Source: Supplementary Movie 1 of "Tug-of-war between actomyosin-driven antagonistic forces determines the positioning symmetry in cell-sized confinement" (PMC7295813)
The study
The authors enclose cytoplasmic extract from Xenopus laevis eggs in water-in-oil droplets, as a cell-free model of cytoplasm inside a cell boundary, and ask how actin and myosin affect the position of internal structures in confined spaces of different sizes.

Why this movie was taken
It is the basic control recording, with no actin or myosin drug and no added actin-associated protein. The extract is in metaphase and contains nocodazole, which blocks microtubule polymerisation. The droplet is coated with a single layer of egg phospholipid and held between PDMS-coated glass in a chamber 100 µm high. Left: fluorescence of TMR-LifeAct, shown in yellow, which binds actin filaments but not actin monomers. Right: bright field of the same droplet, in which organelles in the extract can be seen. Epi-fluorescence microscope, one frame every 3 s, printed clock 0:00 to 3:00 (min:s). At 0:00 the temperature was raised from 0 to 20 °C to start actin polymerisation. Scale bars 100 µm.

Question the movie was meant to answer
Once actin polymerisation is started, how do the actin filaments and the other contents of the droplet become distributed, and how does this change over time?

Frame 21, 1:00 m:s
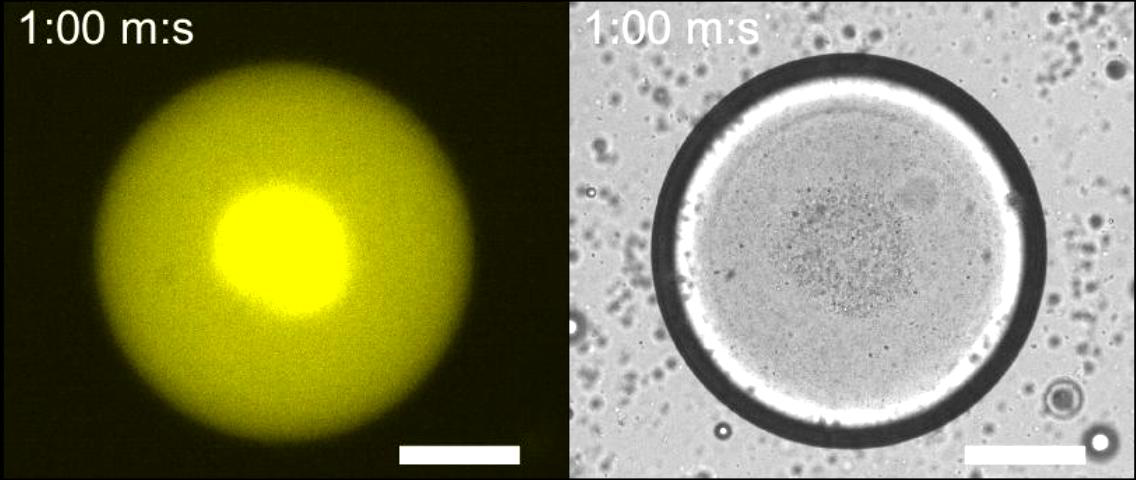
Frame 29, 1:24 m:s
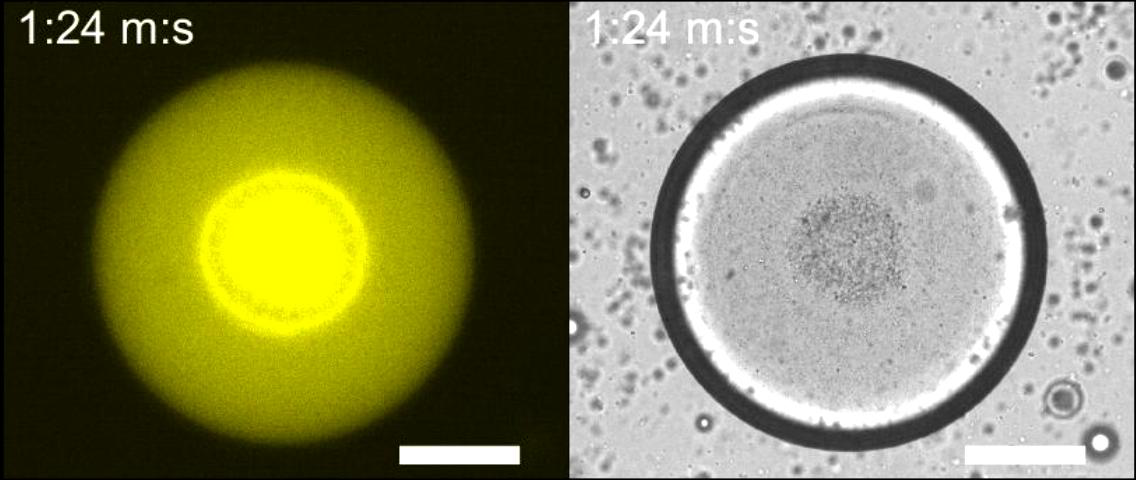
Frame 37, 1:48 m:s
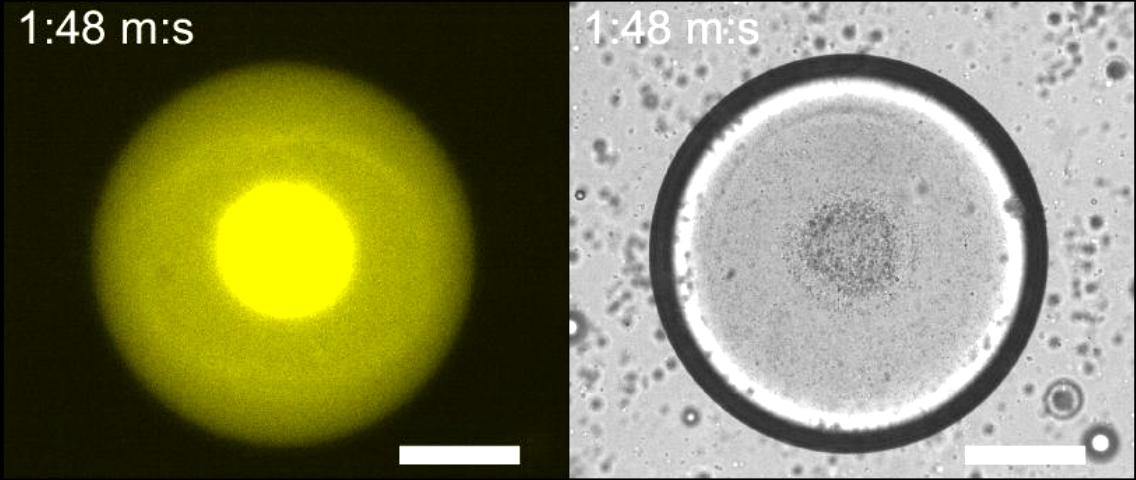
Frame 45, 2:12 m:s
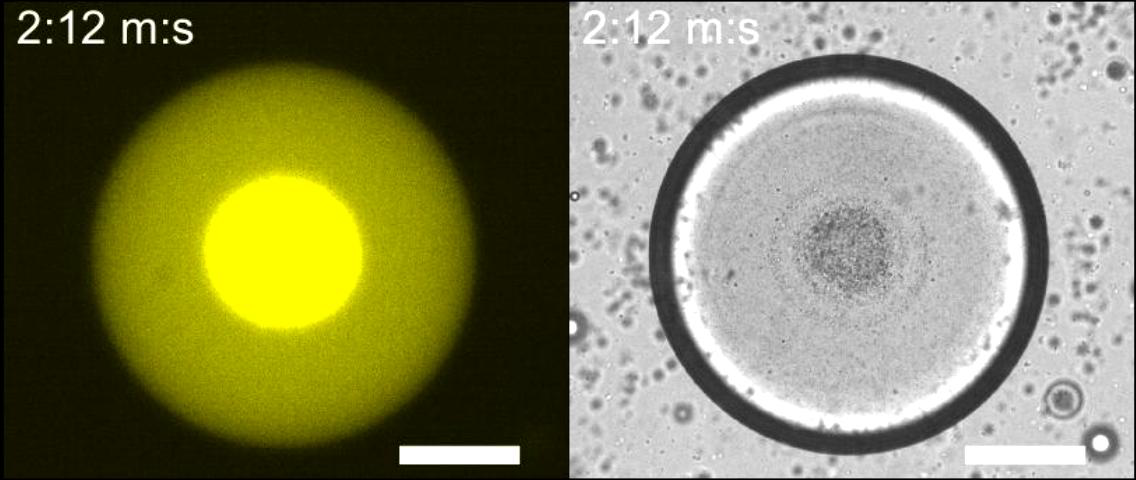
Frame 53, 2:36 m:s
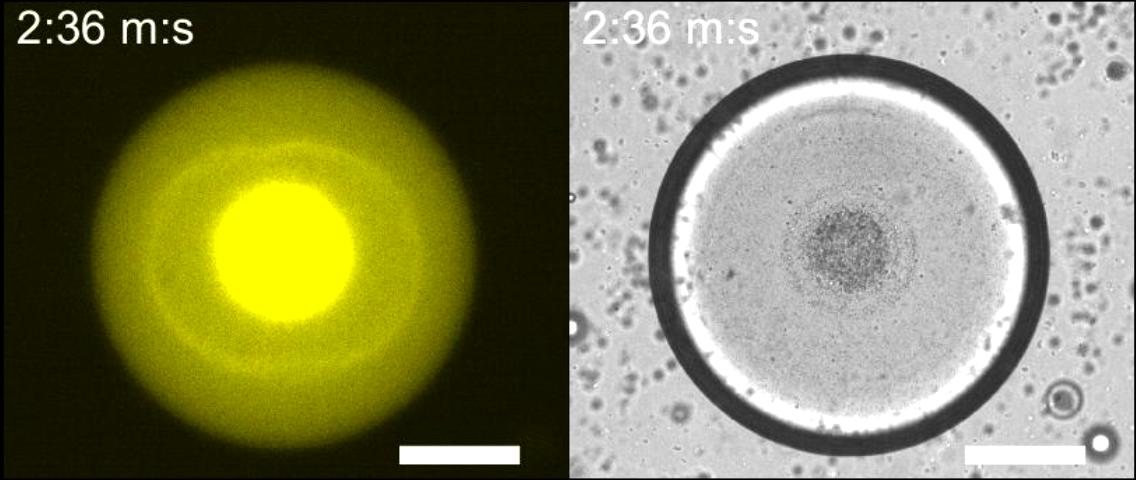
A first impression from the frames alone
Successive waves are oval along the same axis although the droplet is round. Frames show all three rings wider along one direction by roughly 10 to 20% (1:12-1:15, 1:51-1:57, 2:33-2:42), while the droplet outline is circular within about 1%. The third and fourth waves first appear as an arc on the crescent side and lie nearer the core along that axis. Each ring rounds up as it packs. Independent random release from the lipid should give a new orientation each time, so the system probably has a fixed bias: local boundary grip, droplet thickness, a warming gradient, or a network that inherits the shape of the last cycle. Such a bias could set the direction of the small core shifts and, in a smaller droplet, the direction of symmetry breaking. Only three waves in one droplet are available.

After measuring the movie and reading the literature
Three successive actin waves share one oval shape
In one round droplet of frog-egg extract, three of three actin rings closed in as ovals pointing the same way, with two opposite sides running a few seconds ahead; the cause is untested, and none of four other measurable droplets showed this as strongly and steadily.

Warmed frog-egg extract in a droplet first contracts as one gel, then sheds actin rings from its rim about every 45 seconds. The claim was that the three rings in this movie are oval along one fixed axis. It holds for 3 of 3 waves in this single droplet. Its outline departs from a circle by about 1% or less. Each ring is about 15% longer left-right than top-bottom when first traceable and 6-9% as it packs. The axis stays within a few degrees of horizontal, and whole angular profiles correlate at 0.76-0.94 between waves.

The claim does not generalise. In Movie 6, none of four other droplets shows a strong fixed oval: the control alternates between 1-3% and about 10%, CK666 starts oval and becomes nearly round, and calyculin has at most a weak steady axis. The 90-minute movie should settle persistence, but tracking was poor and its early and late axes disagreed.

In time, left and right arrive roughly 4-8 seconds late near the rim and 2-4 seconds late near the core. The delay is present at the first measurable radius and does not grow inward. That suggests earlier starting at top and bottom, though the outer 20 µm are unseen, so fast early travel is possible. Wave 3 is less tidy: a one-sided lead of the top is as large as the two-sided pattern.

What fixes the axis is untested. Inheritance is weakened, not excluded: the gel and core point about 25° away from the waves, and the core was only 2-4% oval before waves 3 and 4, although it was 12% oval before wave 2. A warming gradient alone predicts one early side and fits waves 2 and 4 poorly, but may contribute to wave 3. Image distortion is unlikely because the droplet is round in the same pixels. A local boundary asymmetry is my preferred inference. The footprint grew 3% in radius with its top edge nearly still, hinting at a pinned contact line, yet bright field shows no two-fold rim feature. The suggested link to core shifts gained no support.

The source text searched does not mention the shape, although Fig. 1d and Supplementary Fig. 4 display it. Their kymograph runs along the late axis, so its timing depends by a few seconds on the line chosen; this is an inference. The nearest paper opened shows that squashing droplets biases where symmetry breaks. What remains new is a repeated in-plane oval in one droplet, probably a preparation asymmetry.

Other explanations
1. Memory: each network inherits the last cycle's shape. About 20%. For: profiles correlate, and the core before wave 2 was still 12% oval. Against: gel and core point to about 150°, waves to about 177°; before waves 3 and 4 the core was only 2-4% oval, yet those rings began at 15%. Unseen actin outside the core could still carry memory.
2. Drift or squeeze flow as the droplet spreads. About 12%; may merge with the main explanation. For: spreading is skewed along the short axis. Against: drift falls from about 0.17 to 0.1 px per frame while the oval does not shrink.
3. Warming gradient. About 8%, not measured. A linear gradient should give one early side. Waves 2 and 4 are mainly two-sided, but wave 3 has an equal or larger one-sided part, so it is not excluded as a contributor.
4. Optics, pixel shape, illumination or tilt projection. About 4%. The droplet is round in the same pixels, the ring is one line, Movie 6 axes differ. Tilt was not measured.
5. Chance agreement of three axes. About 1%.

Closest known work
Nearest: PMC7173961 (eLife 2020; opened by keyword). Xenopus extract droplets; squashed ones break symmetry preferentially towards top or bottom glass. Same: boundary geometry directs the contracting network. Different: it concerns where the aggregate ends, not wave shape. Left as new: an in-plane oval repeated over three waves in a round droplet.
PMC7295813 (source, opened): same droplet, waves treated as circular.
PMC13639344 (review; opened by keyword): waves become one-sided in small droplets with an off-centre cluster; here the cluster is near the centre.
PMC7349012, PMC5783953: abstracts in search only, no matching result seen.

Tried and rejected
Ridge tracking without background removal jumped in faint frames; replaced in a check. Apparent double strands in polar maps were not two rings. Bright-field motion was too noisy for angular speeds. Movie 2: a first script failed; the second kept 58 of 474 frames with low axis consistency, in a cropped, off-round droplet. Movie 9: no ring passed. Core shifts: the core sits 5-10% of its radius towards the top between waves, but the droplet drifts down relative to the image, and an early top wave would be expected to push it the other way; no support for the suggested causal link.

